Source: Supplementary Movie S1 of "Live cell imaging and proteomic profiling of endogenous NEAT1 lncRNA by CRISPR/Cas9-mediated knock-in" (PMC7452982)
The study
The authors insert 24 MS2 repeats near the 3' end of the NEAT1 gene in human HEK293T cells, so that this long noncoding RNA, the scaffold of nuclear bodies called paraspeckles, can be followed in live cells.

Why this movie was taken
It is the untreated condition, in normal culture medium, for the long-term imaging. Red is NEAT1, bound by the MS2 coat protein fused to mScarlet (tdMCP-mScarlet-3×Flag). Green is GFP fused to SFPQ, a paraspeckle protein, stably expressed. Single merged panel; z-stacks were taken every 15 min for 6 h at 37 °C (25 frames) and shown as maximum-intensity projections. Clock at top left (h:min:s); scale bar 10 µm.

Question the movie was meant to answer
How do the red NEAT1 signal and the green SFPQ signal behave over 6 h without treatment, in number, size, brightness and position relative to each other?

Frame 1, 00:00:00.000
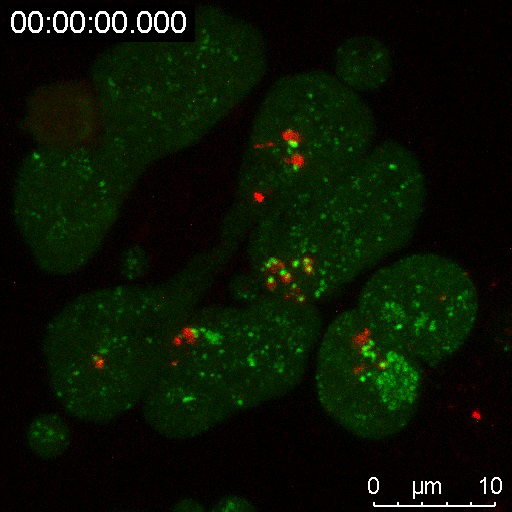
These are human HEK293T nuclei, outlined by GFP-SFPQ, an RNA-binding protein that is mostly nucleoplasmic but also concentrates in paraspeckles. NEAT1 is the RNA scaffold of these bodies. In other work, its 22.7 kb long isoform binds SFPQ and NONO as it is transcribed and folds so that its middle lies in the core and its two ends mark the particle's boundary (PMC12660752). The MS2 repeats near the 3' end should therefore report mainly long NEAT1. The movie asks how stable this RNA-protein partnership is over 6 h without treatment.

At the start, SFPQ fills every nucleus and forms many small foci, but NEAT1 occupies only a few clusters in some nuclei, and the two upper-left nuclear lobes show none. Most SFPQ foci are thus not detectably NEAT1-bound. Where the two meet, the association is close but incomplete: in the central nucleus, SFPQ dots sit within or against NEAT1 patches, while other patches lie beside SFPQ, though projection could superimpose bodies at different depths. The two touching right-hand nuclei, brighter in SFPQ than the rest, each hold granular SFPQ almost free of NEAT1, large and dense in the lower one and looser in the upper. Overexpression could cause this, or the pair may be recent daughters still organizing their nuclear bodies. A dim SFPQ-filled strand joins the lower-left and upper central nuclei; with the small round SFPQ-positive bodies, probably micronuclei, it suggests past division errors. The isolated mScarlet spot outside the nuclei may be aggregated coat protein rather than NEAT1.

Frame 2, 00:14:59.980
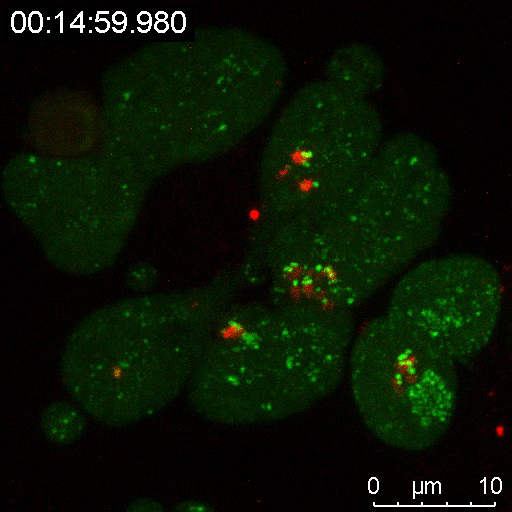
The NEAT1 assemblies persist over these 15 min while their internal arrangement shifts, fitting bodies whose parts remain mobile. In the lower-right nucleus, NEAT1 patches that lay mostly beside the SFPQ dots are now interleaved with them. In the lower-middle nucleus, two neighbouring patches have become one compact patch still touching SFPQ. That could be fusion, but nuclear rotation could also overlay separate bodies in the projection. The central cluster keeps its mixed arrangement, though its NEAT1 looks more diffuse. The nuclei shift by differing amounts, up to about 3 µm, so movement during acquisition could contribute to NEAT1–SFPQ offsets.

The large granular SFPQ assembly persists without recruiting obvious NEAT1, and the upper-left lobes remain NEAT1-negative, so SFPQ foci do not depend on detectable NEAT1. The bright mScarlet spot at the upper central nucleus's edge now lies outside SFPQ's nuclear outline; it too is probably coat-protein aggregate, not a paraspeckle.

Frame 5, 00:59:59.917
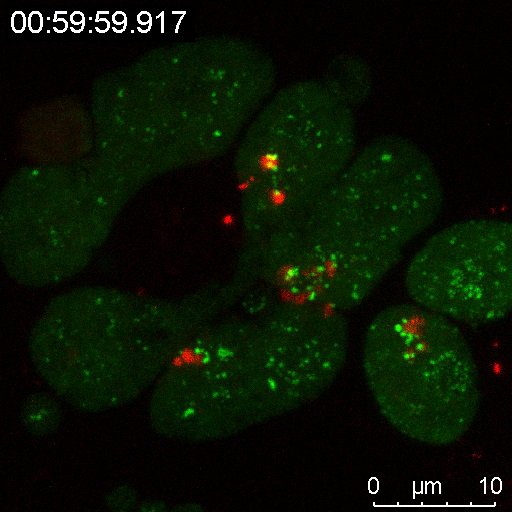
NEAT1 bodies behave differently from nucleus to nucleus: the large clusters last while the smallest fades from clear view. In the lower-left nucleus, the single NEAT1 focus drops to near background; the SFPQ dot that coincided with it is still there at 00:30 but gone by 00:45. Its neighbours keep bright NEAT1, so uniform bleaching is unlikely, and a round, probably autofluorescent body beside the upper-left lobes keeps its brightness, which argues against a shift of the whole imaged depth. RNA decay outpacing new synthesis probably explains the fade, although this body alone could have moved in depth; the upper micronucleus also dims. The upper central nucleus keeps its two NEAT1 bodies, both still touching SFPQ. The central cluster loosens from a clump into an open ring of NEAT1 patches and SFPQ dots, suggesting many linked small bodies rather than one droplet. In the lower-middle nucleus, the merged NEAT1 patch separates into lobes again, which argues against the stable fusion I suggested earlier.

The large granular SFPQ assembly, still without obvious NEAT1, dims and disperses into fewer, fainter granules while NEAT1 in the same nucleus persists, so the two are probably maintained independently. The smaller assembly in the upper right-hand nucleus is densest at 00:30 and only begins to loosen. The two nuclei move apart.

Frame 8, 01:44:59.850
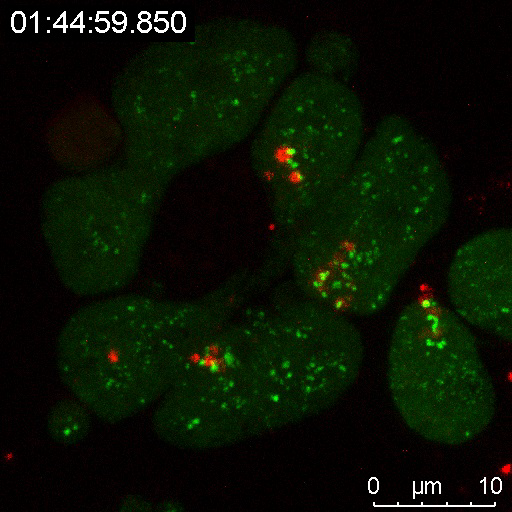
The NEAT1 body that faded in the lower-left nucleus comes back. It is barely visible at first, then brightens over about 30 min into a compact focus in roughly its old place, while SFPQ dots lie nearby but do not concentrate on it, unlike at the start. Renewed transcription at the NEAT1 gene, with SFPQ enrichment lagging or too weak to see, would explain this. The body's own return into the imaged depth is also possible, but the autofluorescent body stays steady, so the whole stack did not obviously shift.

In the lower-right nucleus, the NEAT1–SFPQ cluster stretches into an interleaved chain as the nucleus tapers. Nuclear deformation probably drags linked bodies apart. The outermost NEAT1 signal now lies where SFPQ is no brighter than outside the nuclei, so it may be coat-protein aggregate, or a rim body displaced by movement between channels. The granular SFPQ assembly there disperses further.

Elsewhere the partnership lasts, but SFPQ moves from overlapping to beside the upper central NEAT1 bodies. At 01:30 SFPQ is offset the same way from NEAT1 in all four clusters, by about 0.5 to 1 µm, so movement between channel acquisitions probably contributes to this separation. In the lower-middle cluster, SFPQ and NEAT1 interleave at 01:45.

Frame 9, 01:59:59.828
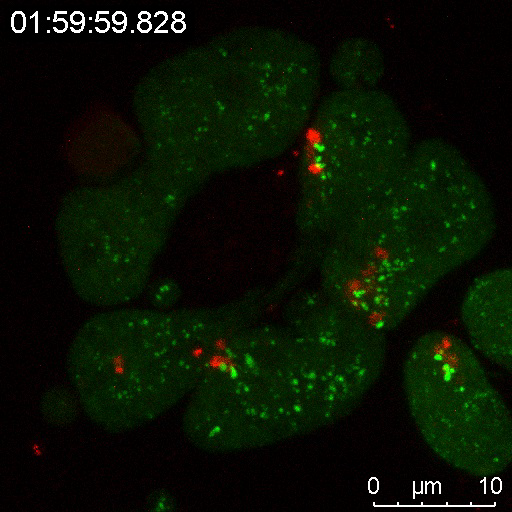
NEAT1 and SFPQ keep their partnership while the nuclei shift and change shape. In the lower-right nucleus, the tapered end rounds up and the stretched NEAT1–SFPQ chain draws back into a shorter cluster, supporting linked bodies that deform with the nucleus. All NEAT1 signal there now lies within SFPQ's outline. The outermost part may therefore have been a rim body displaced between channels, or an aggregate that now overlies the nucleus.

In the upper central nucleus, the NEAT1 bodies now lie near the nuclear edge, joined by fainter NEAT1 and lined with SFPQ dots; nuclear rotation probably moved them there. The returned lower-left NEAT1 focus elongates into two lobes, still without visible SFPQ enrichment.

SFPQ separates from NEAT1 in the central cluster, but the upper central and lower-middle clusters show a similar offset of about 1 µm, roughly along the cells' drift, so movement between channel acquisitions could explain much of it. One micronucleus dims as another brightens, probably from depth changes.

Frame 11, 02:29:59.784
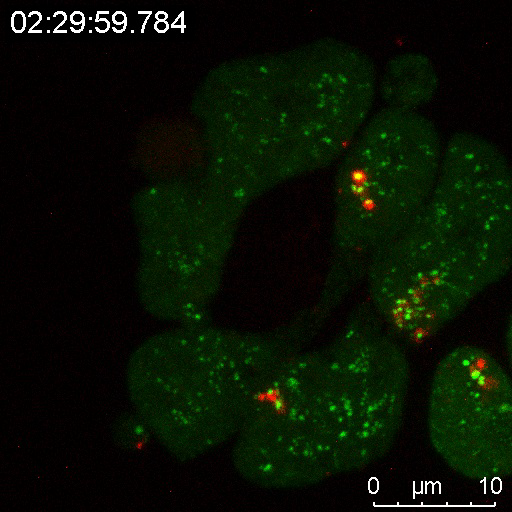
SFPQ comes back into register with NEAT1. In the upper central nucleus, both NEAT1 bodies now contain SFPQ, with NEAT1 rimming the upper one, which fits the known SFPQ-core, RNA-shell arrangement, although a projection cannot prove enclosure. In the central cluster, SFPQ dots again interleave with NEAT1. Recovery in both nuclei together supports channel misregistration as part of the earlier separation. It is not the whole story, since NEAT1 in the lower-right nucleus still lies mostly beside SFPQ.

The lower-left focus dims and then disappears at 02:30. Intermittent NEAT1 production with quick RNA loss could do this, but the round autofluorescent body dims at the same moment, having held steady through the first fade, so this time the imaged depth has probably shifted and the NEAT1 body may simply lie outside it. Central-cluster NEAT1 breaks into finer patches with little change in total signal, as expected if linked bodies spread rather than lose RNA. The lower-middle NEAT1 patches draw into one compact group, but their earlier re-separation cautions against calling this fusion.

The cells move several micrometres, mostly in the last 15 min, yet the large assemblies travel with their nuclei.

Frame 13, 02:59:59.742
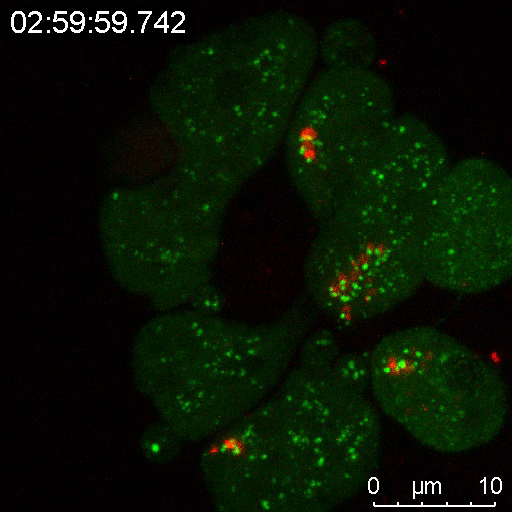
NEAT1 assemblies hold together while their nuclei are pushed about, but their internal layout remains loose. A NEAT1-negative nucleus rich in fine SFPQ foci, probably the former neighbour of the lower-right nucleus, comes to lie against the central nucleus, whose NEAT1–SFPQ cluster spreads into a longer interleaved band. In the upper central nucleus, the two NEAT1 bodies draw closer, by about 1 µm, though rotation could shorten the projected gap. SFPQ shifts beside them, then partly overlaps again, so the core-and-shell look I described was not a stable feature of this view.

In the lower-left nucleus, a faint NEAT1 focus overlapping SFPQ appears midway and is gone 15 min later. The autofluorescent body brightens slightly and then dims with it, so movement in depth fits at least as well as weak, intermittent production.

The nearby micronucleus ends with one bright SFPQ focus and no visible NEAT1, further evidence that SFPQ can concentrate without detectable NEAT1. The lower-right nucleus, now wholly in view, keeps its NEAT1 cluster but no longer shows a large granular SFPQ assembly.

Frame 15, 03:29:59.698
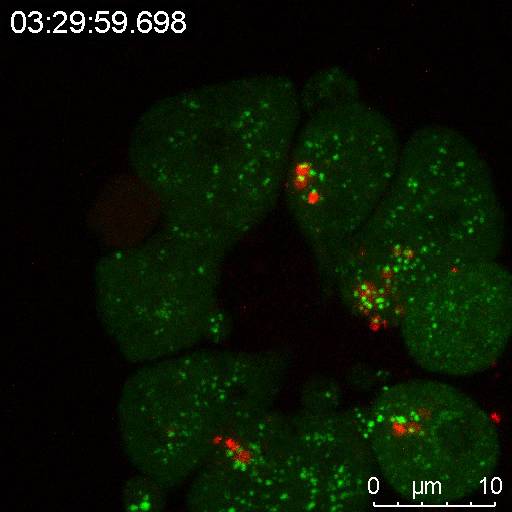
Nuclei separate while their NEAT1 assemblies stay intact. The dim SFPQ-filled strand that has joined the lower-left and upper central nuclei since the start thins by 03:15 and is parted by 03:30, leaving a blunt tip on each; either the bridge broke or its middle left the imaged depth. In the central nucleus, now clearly separated from the upper central one, the interleaved band becomes a dense rosette of NEAT1 around SFPQ dots, plus small outlying patches. Several touch SFPQ, but the outermost lies at the nucleus's rim with little SFPQ and may be extranuclear aggregate. In the upper central nucleus, the two NEAT1 bodies move apart again as the upper one lengthens, so their earlier approach was not the start of lasting fusion. The lower-middle group opens into a chain, with SFPQ moving from overlap to its side.

In the lower-right nucleus, SFPQ passes from one side of NEAT1 to the other as the nucleus rounds up, probably through rotation. Offsets now point different ways in different nuclei, so one shared channel shift cannot explain them all.

In the lower-left nucleus, a faint NEAT1 focus returns near SFPQ as the autofluorescent body regains some brightness, again fitting movement in depth or intermittent production. The single SFPQ focus in its micronucleus resolves into several, still without visible NEAT1.

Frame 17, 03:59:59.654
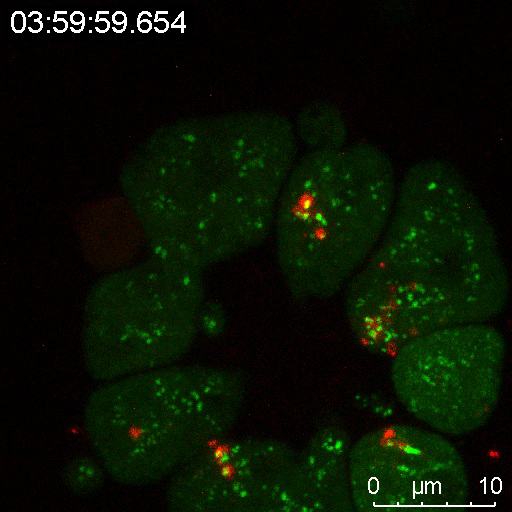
NEAT1 comes back abruptly in the lower-left nucleus. The faint focus is gone at first, then within 15 min a bright, compact body appears near the same place. A transcription burst could be that fast, since at published elongation rates of 2 to 6 kb/min (PMC4072947) polymerase would cross the roughly 23 kb long isoform in about 4 to 11 min. However, the autofluorescent body dims sharply when the focus is missing and recovers as it returns, so a stored body moving out of and back into the imaged depth is the likelier explanation. SFPQ lies around it without visibly concentrating on it.

In the upper central and lower-middle nuclei, SFPQ moves from beside or partly over NEAT1 to overlap both main bodies, and the central cluster becomes more intermixed again as its NEAT1 falls by about a fifth. Recovery in several nuclei together again points to some channel misregistration, although the partnership itself persists. At 03:45, mScarlet patches almost free of SFPQ lie just beyond the central nucleus's rim, probably aggregate.

The lower-right cluster first compacts, then stretches, with NEAT1 at one end and an SFPQ rod at the other. The nucleus moved several micrometres, so deformation or motion smear could explain the rod.

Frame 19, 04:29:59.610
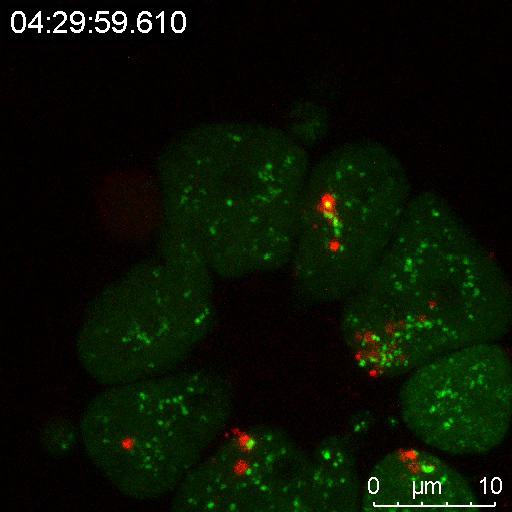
The lower-left nucleus now holds its NEAT1 body: the focus that appeared abruptly stays compact and bright for 30 min, unlike the faint, brief returns before it. Sustained production or stable storage within the imaged depth would both fit. SFPQ overlaps it at 04:15 but is back at the nucleoplasmic level there 15 min later, so the contact is brief or a chance overlap in projection, and most SFPQ stays scattered nearby.

In the upper central nucleus, the two NEAT1 bodies move apart by just under 1 µm while a string of SFPQ foci spans the gap and SFPQ stays inside the upper body. This suggests a flexible, linked assembly, although a chance alignment in projection is possible. The lower-middle NEAT1 draws together as SFPQ separates from it, then reopens into two bodies with SFPQ back on the upper one, another reversible rearrangement rather than fusion.

Central-cluster NEAT1 stays dispersed among SFPQ dots at a similar total. The lower-right SFPQ rod shortens over both steps into a curved focus against NEAT1, so it was probably a deformed assembly more than smear.

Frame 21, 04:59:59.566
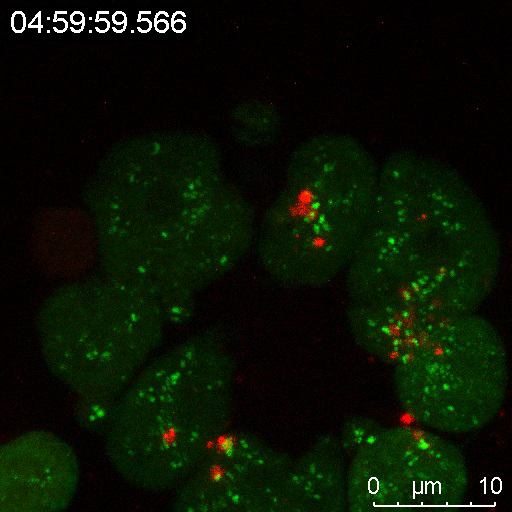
NEAT1 clearly inside the lower-right nucleus drops to roughly a quarter at 05:00, as the cluster stretches again and a bright mScarlet focus appears just beyond the rim, where a small spot had shown 15 min before. SFPQ there is no brighter than outside the nuclei, so a dim nuclear tip is unlikely. Either a coat-protein aggregate has come to the rim while the nucleus lost visible NEAT1, or a rim body was displaced by movement between channels.

The lower-left NEAT1 body has now stayed bright for about an hour. SFPQ touches its edge at the end, as it had overlapped it at 04:15, but without lasting enrichment.

In the upper central nucleus, the upper NEAT1 body loosens first around its SFPQ, then resolves into a compact focus and a more diffuse patch, with SFPQ moved mostly to one side. Unfolding of a multi-part cluster or rotation would explain this better than rapid new synthesis. Meanwhile, SFPQ overlaps both main lower-middle bodies, so a shared channel shift alone is unlikely.

Central-cluster NEAT1 remains dispersed, several patches overlapping SFPQ, while the neighbouring nucleus slides over its edge. The upper-left nuclei move several micrometres and remain NEAT1-negative, as does a nucleus newly entering view.

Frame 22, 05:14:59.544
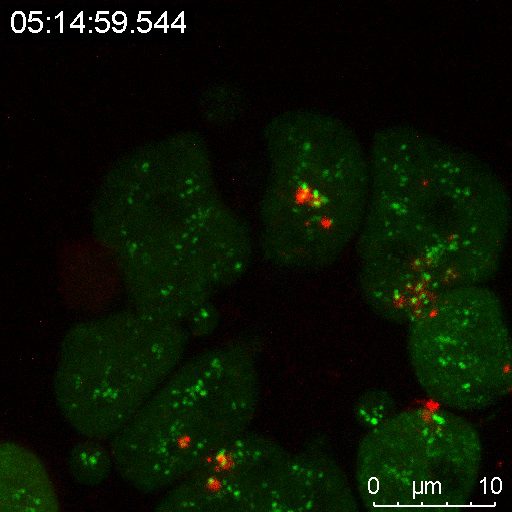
The central nucleus's dispersed NEAT1 regains order: several faint patches now surround or overlap individual SFPQ dots, consistent with many small linked paraspeckles, each with an SFPQ core. Its cluster moves about 3 µm with the nucleus. A bright focus near the overlapping neighbour keeps pace with it but lacks clear SFPQ; in projection it could belong to either nucleus or lie outside both.

In the upper central nucleus, the compact focus and diffuse patch gather into one body edged by SFPQ, and the lower body comes about 1 µm closer. This reverses the loosening, favouring refolding or rotation over new synthesis.

The lower-right chain shortens as its nucleus rounds up, but the brightest mScarlet focus stays at or beyond the rim even though SFPQ and NEAT1 are back in register in the lower-middle and central clusters. Channel movement alone therefore explains it less well, and coat-protein aggregate becomes likelier. Its faint sideways tail may be motion smear. NEAT1 inside this nucleus stays low. The lower-left body persists without clear further SFPQ gain, while both lower-middle bodies retain SFPQ. A new mScarlet spot at the right-hand nucleus's outer edge could be NEAT1 or aggregate.

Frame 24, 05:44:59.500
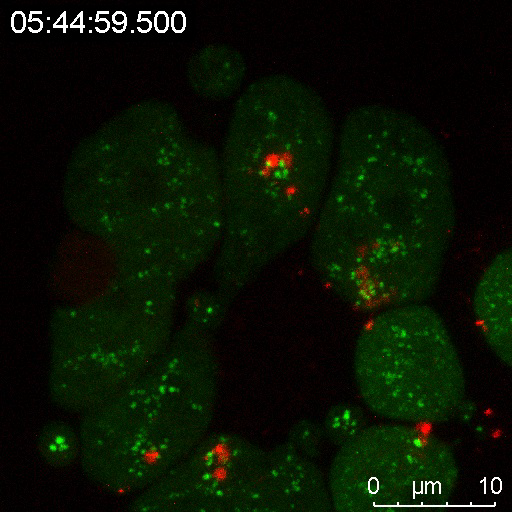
The upper central and lower-left nuclei again draw out tapered, SFPQ-positive tips, and at 05:30 these meet as a thin, dim bridge across the gap where a similar strand joined the same two nuclei for about the first three hours. A nucleoplasmic bridge left by incomplete division, out of view or parted in between, is the likeliest reading, although two tips overlapping in projection would look similar. The NEAT1 bodies stay within the main nuclear regions. The upper central body opens into several patches around a group of SFPQ dots, while the lower body stays compact, again suggesting a multi-part cluster.

In the central nucleus, NEAT1 becomes a more diffuse band, still mixed with SFPQ. As this nucleus separates from its neighbour, the bright focus stays at the neighbour's rim, so it is probably not central-cluster NEAT1. The spot at that neighbour's outer edge has probably also ended up outside it, and further extranuclear spots appear; coat-protein aggregates are likelier than NEAT1.

The lower-left body persists with SFPQ alongside, while SFPQ moves beside both lower-middle bodies.

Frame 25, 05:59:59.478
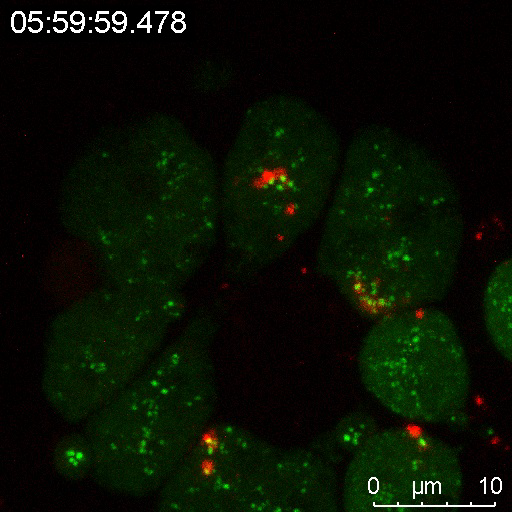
The lower-left nucleus loses its visible NEAT1 body in one 15 min step, after about 1 h 45 min of strong signal, while SFPQ foci remain. Rapid RNA loss is possible. But the autofluorescent body dims at once, as it did at three earlier disappearances, and the upper micronucleus nearly disappears, so a shift of the imaged depth is more likely. The dim bridge is no longer continuous, but the two tips still face each other across a short gap, and the same depth shift could hide its middle.

Central NEAT1 condenses from a loose band into a short arc overlapping several SFPQ dots, while the SFPQ group above it is left almost NEAT1-free. The bright focus slides about 4 µm along the neighbour's rim, independently of both nuclei, supporting an extranuclear aggregate. Upper central NEAT1 regathers beside SFPQ, and SFPQ again overlaps both lower-middle bodies.

Over 6 h untreated, the large NEAT1 clusters persist with reversible rearrangement and shifting SFPQ contact, but not all keep the same amount: lower-middle NEAT1 has grown by about half, the central and upper central clusters end near where they began, and the lower-right nucleus holds less than before 05:00.

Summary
Human HEK293T nuclei hold NEAT1 RNA in a few clusters, while SFPQ fills the nucleoplasm and forms many more foci, only some of them touching visible NEAT1. In other work, long NEAT1 recruits SFPQ as it is transcribed and builds paraspeckles (PMC12660752). Here four nuclei keep NEAT1 clusters throughout, while the upper-left lobes never show any. The clusters travel and deform with their nuclei. The lower-right one stretches into a chain by 01:45, shortens by 02:00, and loses much of its clearly intranuclear signal at 05:00, when an SFPQ-free mScarlet focus appears at the rim. The central cluster opens into a ring by 01:00, forms a rosette around SFPQ dots at 03:30, disperses by 05:00 and gathers into an arc at 06:00. The upper central and lower-middle bodies approach and separate reversibly, so none shows lasting fusion. The lower-left focus fades by 01:00, returns by 01:45, vanishes by 02:30, reappears strongly near 04:00 and is gone at 06:00. A dim SFPQ strand joins the lower-left and upper central nuclei until about 03:15 and again at 05:30.

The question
The movie answers it partly. The number of visible NEAT1 bodies fluctuates without a steady trend: four clusters persist (00:00, 03:30, 06:00), while the lower-left focus is intermittent (01:45, 05:00, 06:00). Cluster shape changes reversibly through spreading and regathering. NEAT1 signal differs between nuclei: the lower-middle cluster gains about half over 6 h, the upper central one rises slightly, the central one ends near its starting level, and the lower-right one falls late. Diffuse SFPQ stays nearly constant, falling by some 15% at most in the nuclei followed, and SFPQ foci persist. SFPQ repeatedly overlaps, interleaves with or lies beside NEAT1 (02:30, 03:30, 05:00), so association is lasting but incomplete. At 01:30 and 02:00 several clusters are offset the same way, so some separation is movement between channels. Projection and depth changes also prevent exact counts or colocalization, and one field gives few cells.

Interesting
First, the lower-left NEAT1 focus comes and goes near one place. Its later disappearances (02:30, 03:00, 03:45, 06:00) coincide with dimming of a round, probably autofluorescent body, so depth shifts probably explain them. The first fade and return (00:30 to 01:45) occur while that body is steady and are the better candidate for RNA decay and renewed transcription, with low to moderate confidence. Faster, deeper z-stacks with a DNA marker for the NEAT1 locus and nascent-RNA FISH would decide.

Second, both touching right-hand nuclei hold granular, NEAT1-poor SFPQ assemblies early on, which disperse over about two hours while NEAT1 persists in the lower one. Another paraspeckle protein, PSP1, moves to nucleolar caps when transcription is blocked (PMC5036046), and another movie of this study shows bright SFPQ assemblies dispersing similarly. The pair could be recent daughters restarting transcription, or overexpression could drive separate condensates. The dispersal is clear, its cause a guess. Endogenously tagged SFPQ, a nucleolar marker and imaging from mitosis would test it.

Third, micronuclei, and nuclei without visible NEAT1, keep SFPQ foci, prominent in two micronuclei at 06:00. These may be NEAT1-independent, or hold untagged NEAT1 or too little coat protein. The foci are clear; independence is only a guess. FISH against native NEAT1, co-staining for NONO and PSPC1, and DNA FISH for the NEAT1 locus would distinguish these.

